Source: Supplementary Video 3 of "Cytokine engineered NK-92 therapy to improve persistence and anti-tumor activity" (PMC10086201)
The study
The authors engineered NK-92 cells, a human natural killer cell line that normally needs added IL-2, to carry IL-2 tethered to their own plasma membrane (MBP NK cells), and compared them with parental NK-92 cells in culture, tumour spheroids and mice.

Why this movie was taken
It is one of six movies (S1-S6) of NK cells confined with K562 human leukaemia cells in PDMS microwells, without added IL-2, at effector-to-target ratios of 2:1, 1:1 or 1:2. The central well starts with one blue and two green cells, matching 1:2. The effectors are probably parental NK-92, inferred from file order; the file does not label them. NK cells are stained with CellTracker blue, K562 cells with calcein AM (green, live-cell dye); ethidium homodimer 1 in the medium marks dead cells red. Live confocal imaging, apparently overlaid on transmitted light (grey); dark rounded outlines are well walls. Neighbouring wells are partly visible. No clock or scale bar is visible; frame interval and duration are not given.

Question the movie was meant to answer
How do the NK cell and the K562 cells sharing a well behave over time, and does any K562 cell die, and if so when?

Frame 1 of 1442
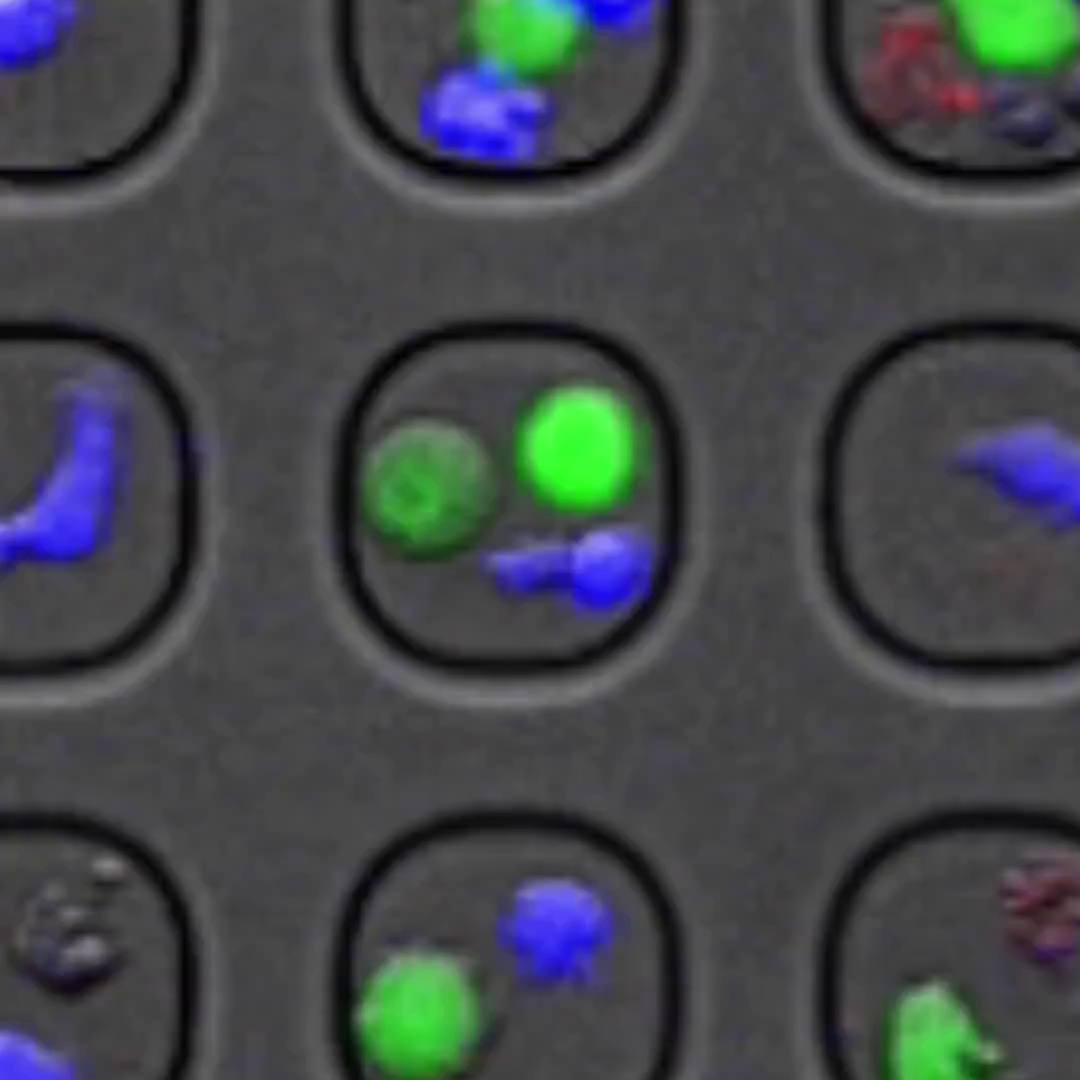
One natural killer cell is shut in a microwell with two K562 leukaemia cells, so any meeting between them can be followed cell by cell. K562 cells carry little or no MHC class I, so they barely engage the inhibitory receptors that normally restrain NK cells. An NK cell that adheres to one can build an immune synapse and release perforin and granzymes there. Perforin damage or later membrane failure would let calcein leak out and ethidium homodimer reach the nucleic acids. NK-92 cells depend on IL-2 for growth and sustained killing, so the movie probes what one effector, probably parental, can do against two targets without added cytokine.

At the start, both targets are round and exclude ethidium, so their membranes are apparently intact. One retains calcein strongly; its larger neighbour is much dimmer and uneven, perhaps from poor loading, weak esterase activity or an early leak, which makes its health less certain. The CellTracker-labelled NK cell has a rounded body and a narrow extension, the polarised shape of a crawling lymphocyte. It lies close to the brighter target, but no broad contact is evident. Ethidium-positive remains in nearby wells show that some cells were already dead when this clip begins.

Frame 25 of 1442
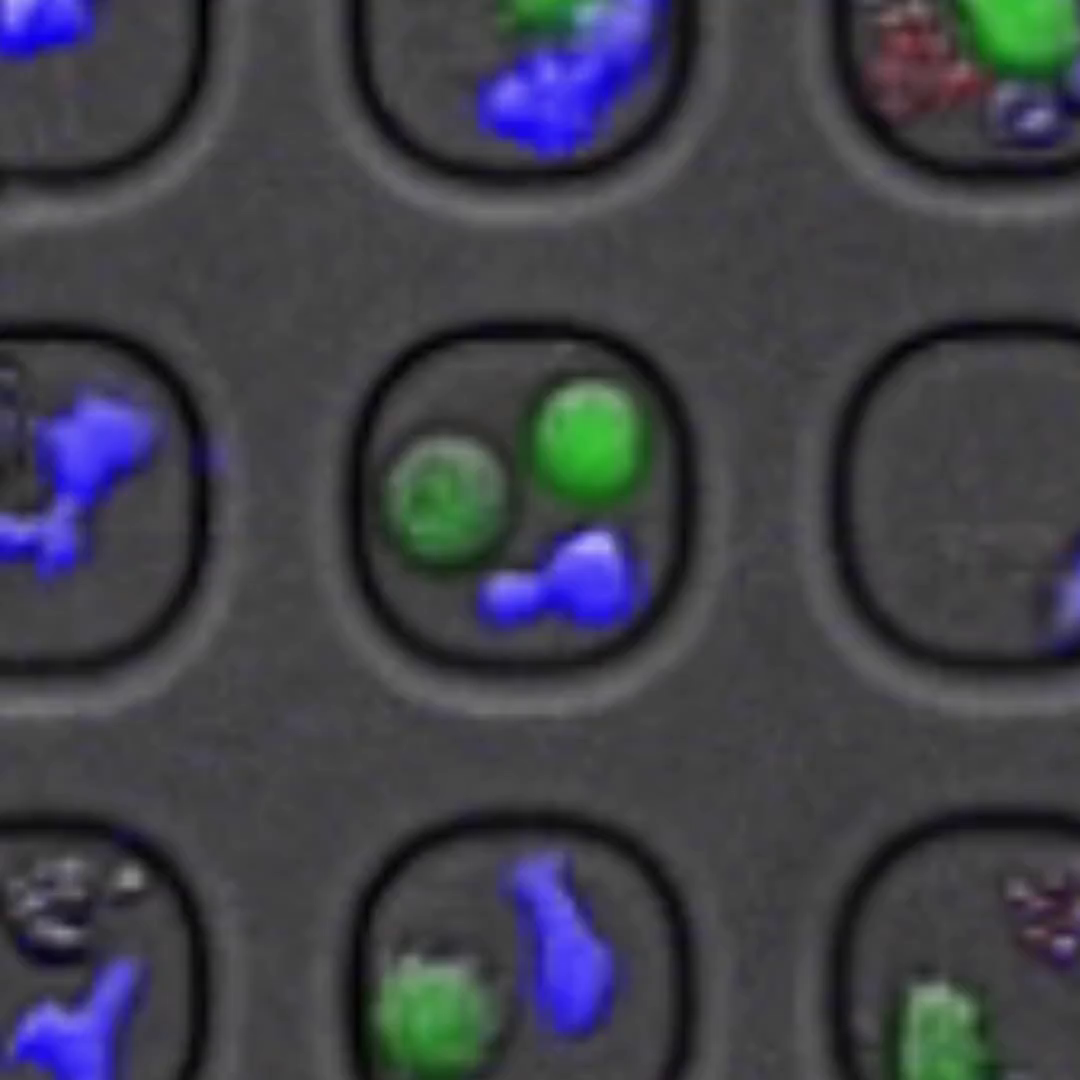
The NK cell is remodelling its cytoskeleton without yet committing to a target. Its thin extension has become a short, rounded lobe joined to the body by a narrow neck, while the body has broadened and pushed up toward the brighter K562 cell. A gap still seems to separate them, so this is probably probing rather than a mature synapse. NK cells in adjacent wells also changed shape or crawled far across their wells, so motility persists without added IL-2, at least this early. The early frames repeat one image, so the speed of these changes cannot be judged.

Both central targets have lost calcein signal together. The brighter one fell by about half, and by more in reality because it was saturated at the start; the dim one fell by about a third. K562 cells in other wells dimmed too, including one not touching its NK cell. A loss shared by all of them in one step argues against a killing-specific leak and points to bleaching, early dye efflux or altered acquisition. Both targets stay round, smooth and ethidium-negative, so neither shows evidence of death.

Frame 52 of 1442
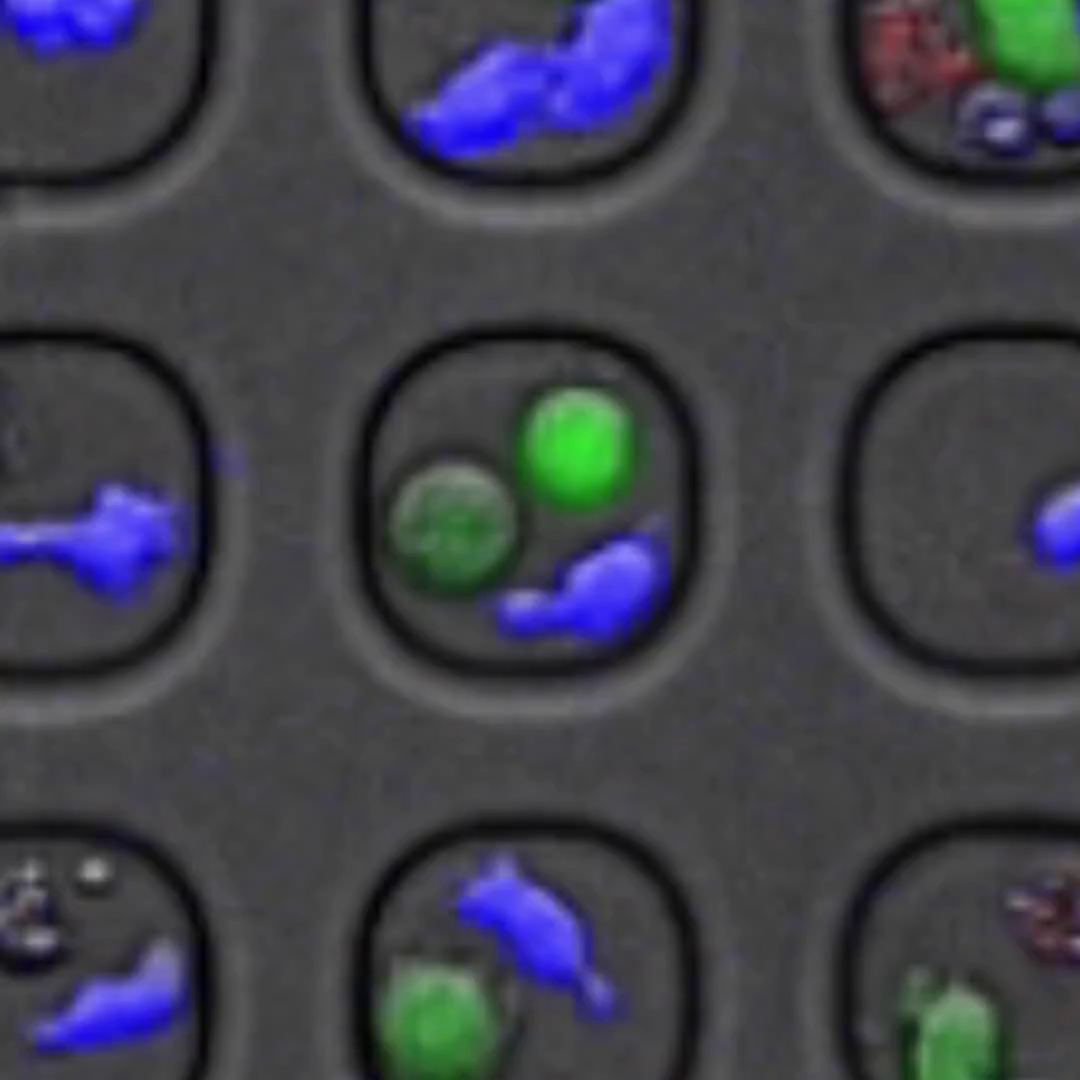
The NK cell is still crawling and searching rather than settling onto a target. Its body has flattened and drawn out along the well wall beside the brighter K562 cell, with a new pointed tip, while the rounded lobe stays attached at the other end. Actin-driven protrusion at one end and myosin contraction at the other probably produce this shape. A gap to the brighter K562 cell remains, and the NK cell shows no flattened, stable interface that would suggest a synapse. NK cells in neighbouring wells also reoriented or stretched, so motility continues without added IL-2.

Both targets remain round and ethidium-negative, and have shifted slightly closer together. The brighter one has regained only a small part of its lost calcein signal, while the dim one has faded a little further. Dye lost through a damaged membrane would not return, so the rebound is probably a focus change. The larger loss that came first has not been recovered, so bleaching, efflux or a lasting acquisition change still fits it best. The dim target remains weak and uneven, with no sign of death.

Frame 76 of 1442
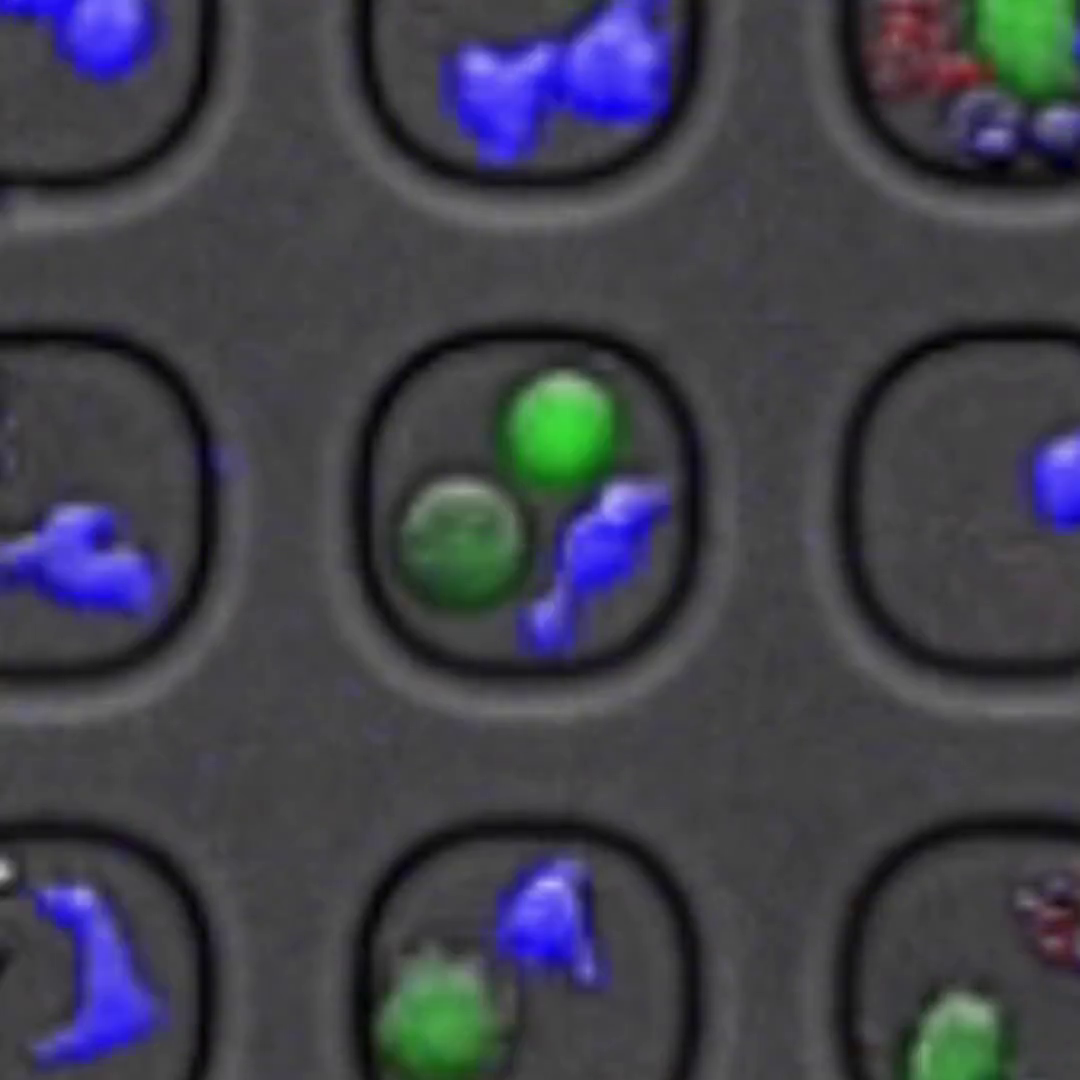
The NK cell is advancing on the brighter K562 cell, and its polarity is now clearer. Its body and broad front have moved up between the target and the well wall, while the small lobe has stayed near its earlier place, joined by a longer, thinner neck. That lobe is probably a uropod, the adhesive rear of a crawling lymphocyte, which holds on until myosin contraction pulls it in.

The front now lies just below the brighter target and may touch it at a point. The NK cell has not rounded up or spread against it, as effectors often do when forming a stable synapse, so this looks like scanning. The target has shifted slightly away, perhaps nudged or just drifting.

Both K562 cells remain round and exclude ethidium. The dim one still holds its weak calcein and has a smooth outline, which argues against ongoing membrane failure. Neither shows a response to attack.

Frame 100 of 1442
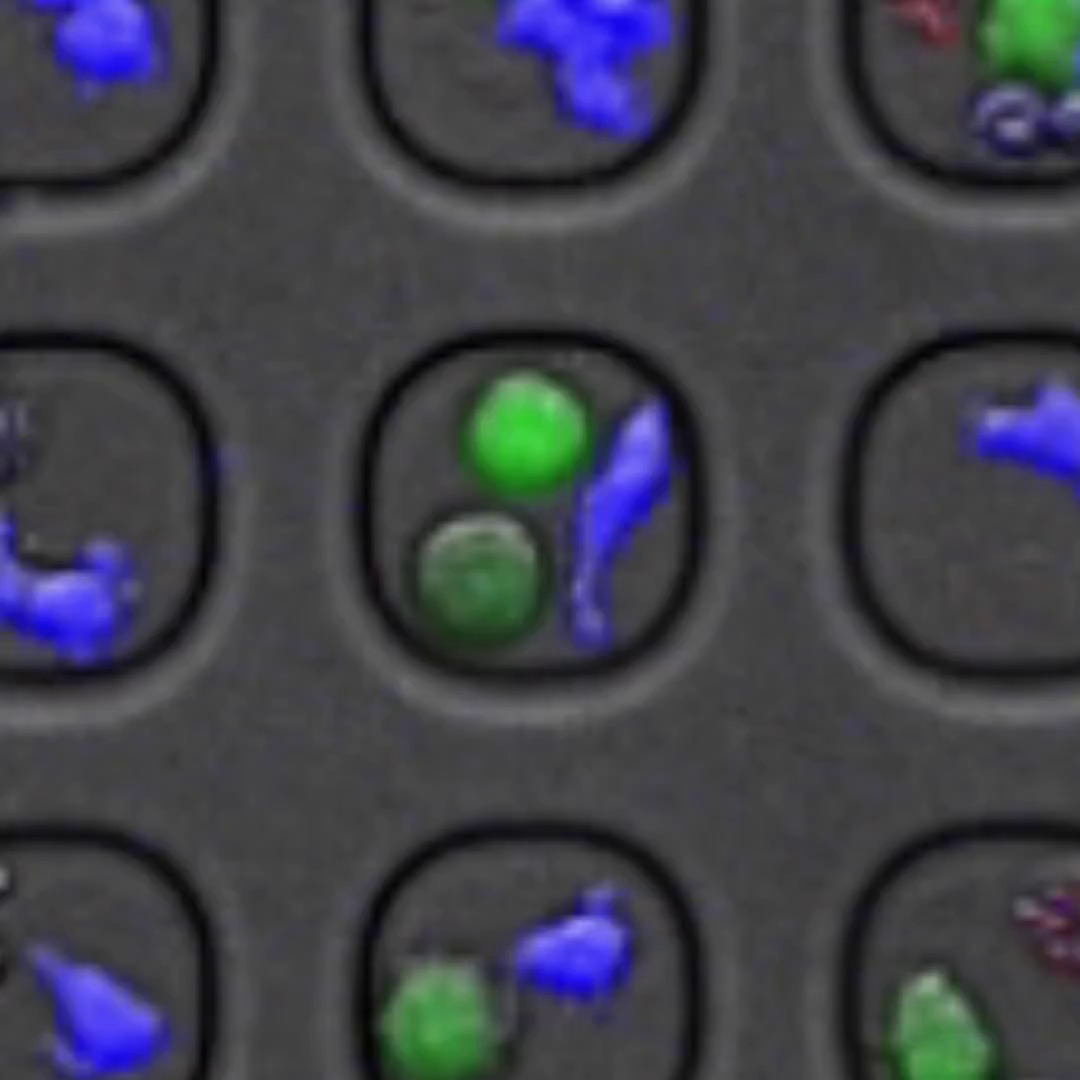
The NK cell is crawling past the brighter K562 cell instead of stopping to engage it. Its body has pushed on between that target and the well wall, and its pointed front now extends beyond the target's side. The rear lobe has thinned into a slender trailing tail and shifted sideways. That fits the uropod reading: cytoplasm moving forward while rear adhesions loosen, probably through myosin contraction.

The brighter target has moved away from the NK cell and may be brushed by its flank. Pushing could explain this, though loosely attached K562 cells also drift, and the dim target has shifted too. The NK cell remains stretched and has not spread against the brighter target, so brief contact without a stable synapse is the better reading. Only one new image separates these states, so a shorter encounter could have been missed.

Both targets remain round, keep their calcein and exclude ethidium, so there is still no sign of a lethal hit.

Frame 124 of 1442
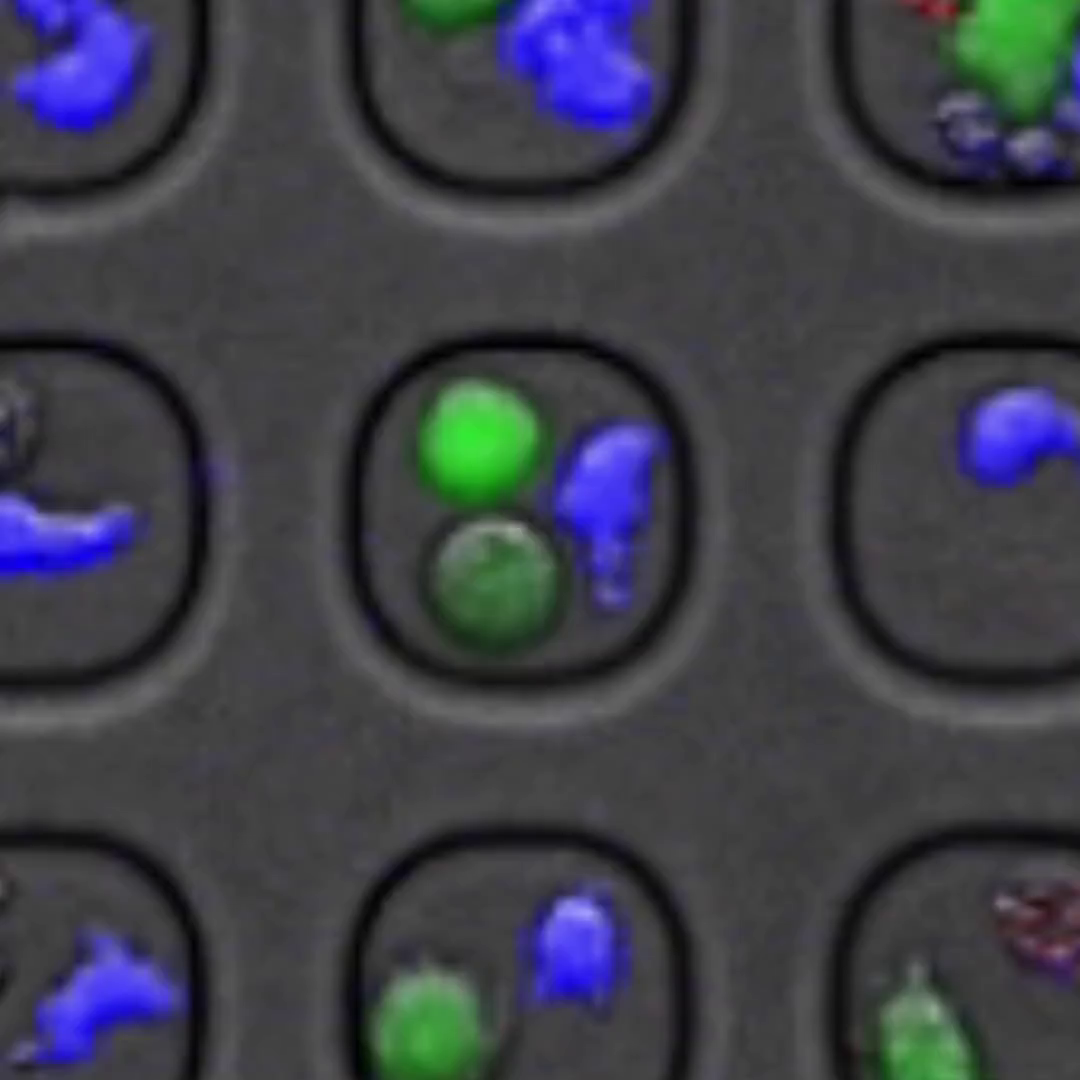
The NK cell has contracted rather than continuing past the brighter K562 cell, so its advance along the wall was not sustained. Its pointed front has drawn back slightly, its rear tail has shortened toward the body, and the body has broadened, with a blunt bulge facing the space beside the two targets. Myosin contraction with partial release of rear adhesions would produce this, and the bulge may be a new actin-driven protrusion as the cell repolarises. The NK cells in neighbouring wells have reshaped too, so this need not be a response to a target.

The brighter K562 cell has moved farther from the NK cell, leaving a visible gap, while the dim one has shifted toward it. Those opposite movements weaken the idea that pushing alone moves the targets; drift or contact between the K562 cells could contribute. No synapse-like interface has formed, and both targets stay round, calcein-retaining and ethidium-negative, so the near encounter has left no visible damage.

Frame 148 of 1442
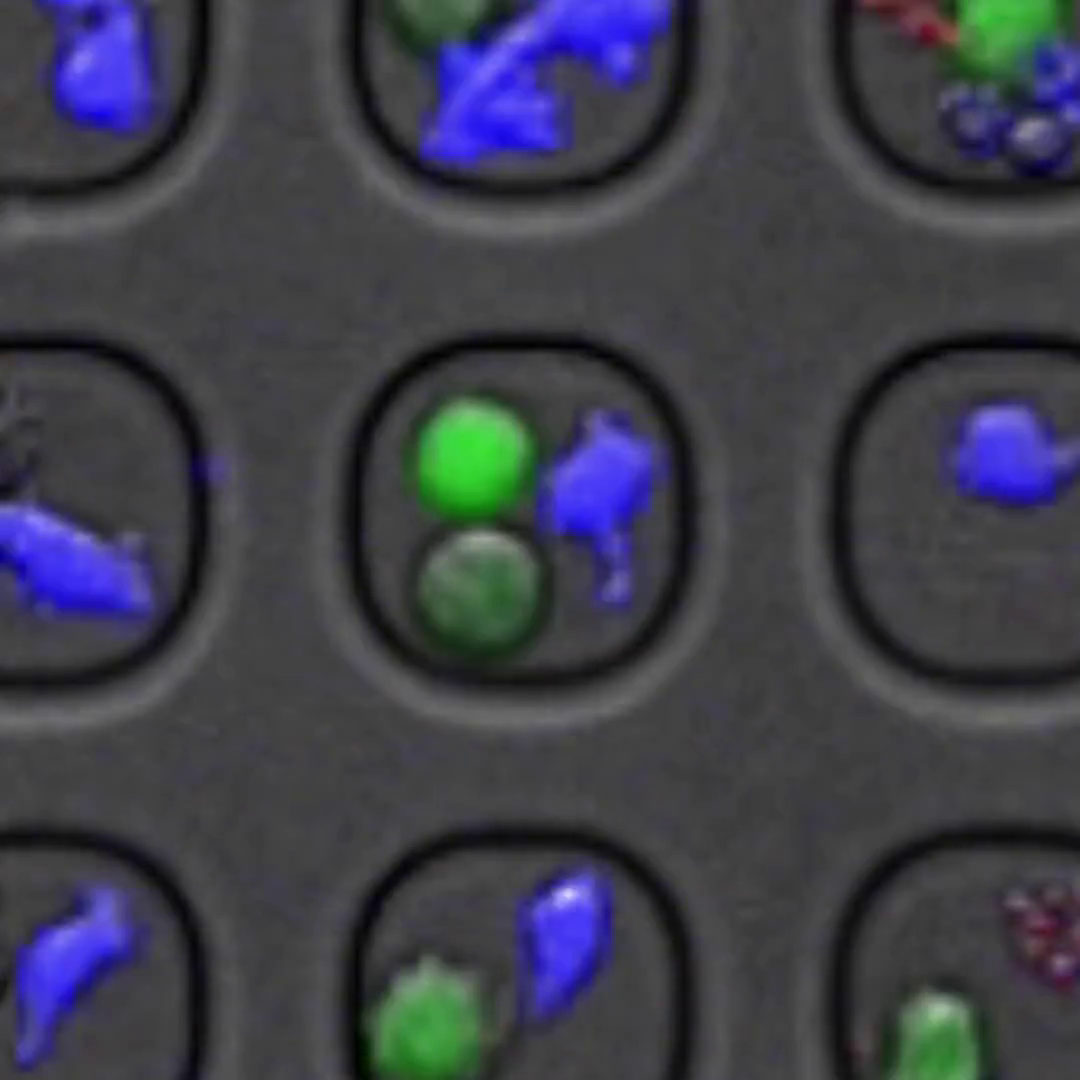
The NK cell is repolarising on the spot, still without committing to a target. The single pointed front along the wall has given way to several short projections around a compact body, as if competing actin-rich protrusions are sampling different directions. The slender tail has thinned, but its tip has stayed in place, so the rear is probably still anchored and limiting how far the cell can move. The bulge noted earlier now reaches closer to the brighter K562 cell, but a narrow gap appears to remain and no flattened interface has formed.

The two targets have come together and shifted slightly away from the NK cell. Both stay round and ethidium-negative, and the brighter one keeps its calcein.

In the well above, NK cells have spread widely beside a partly visible K562 cell whose calcein has dimmed. Because the brighter central target did not dim, a change in acquisition alone is less likely; an early leak is possible, but so is a focus shift, and no ethidium entry is visible there.

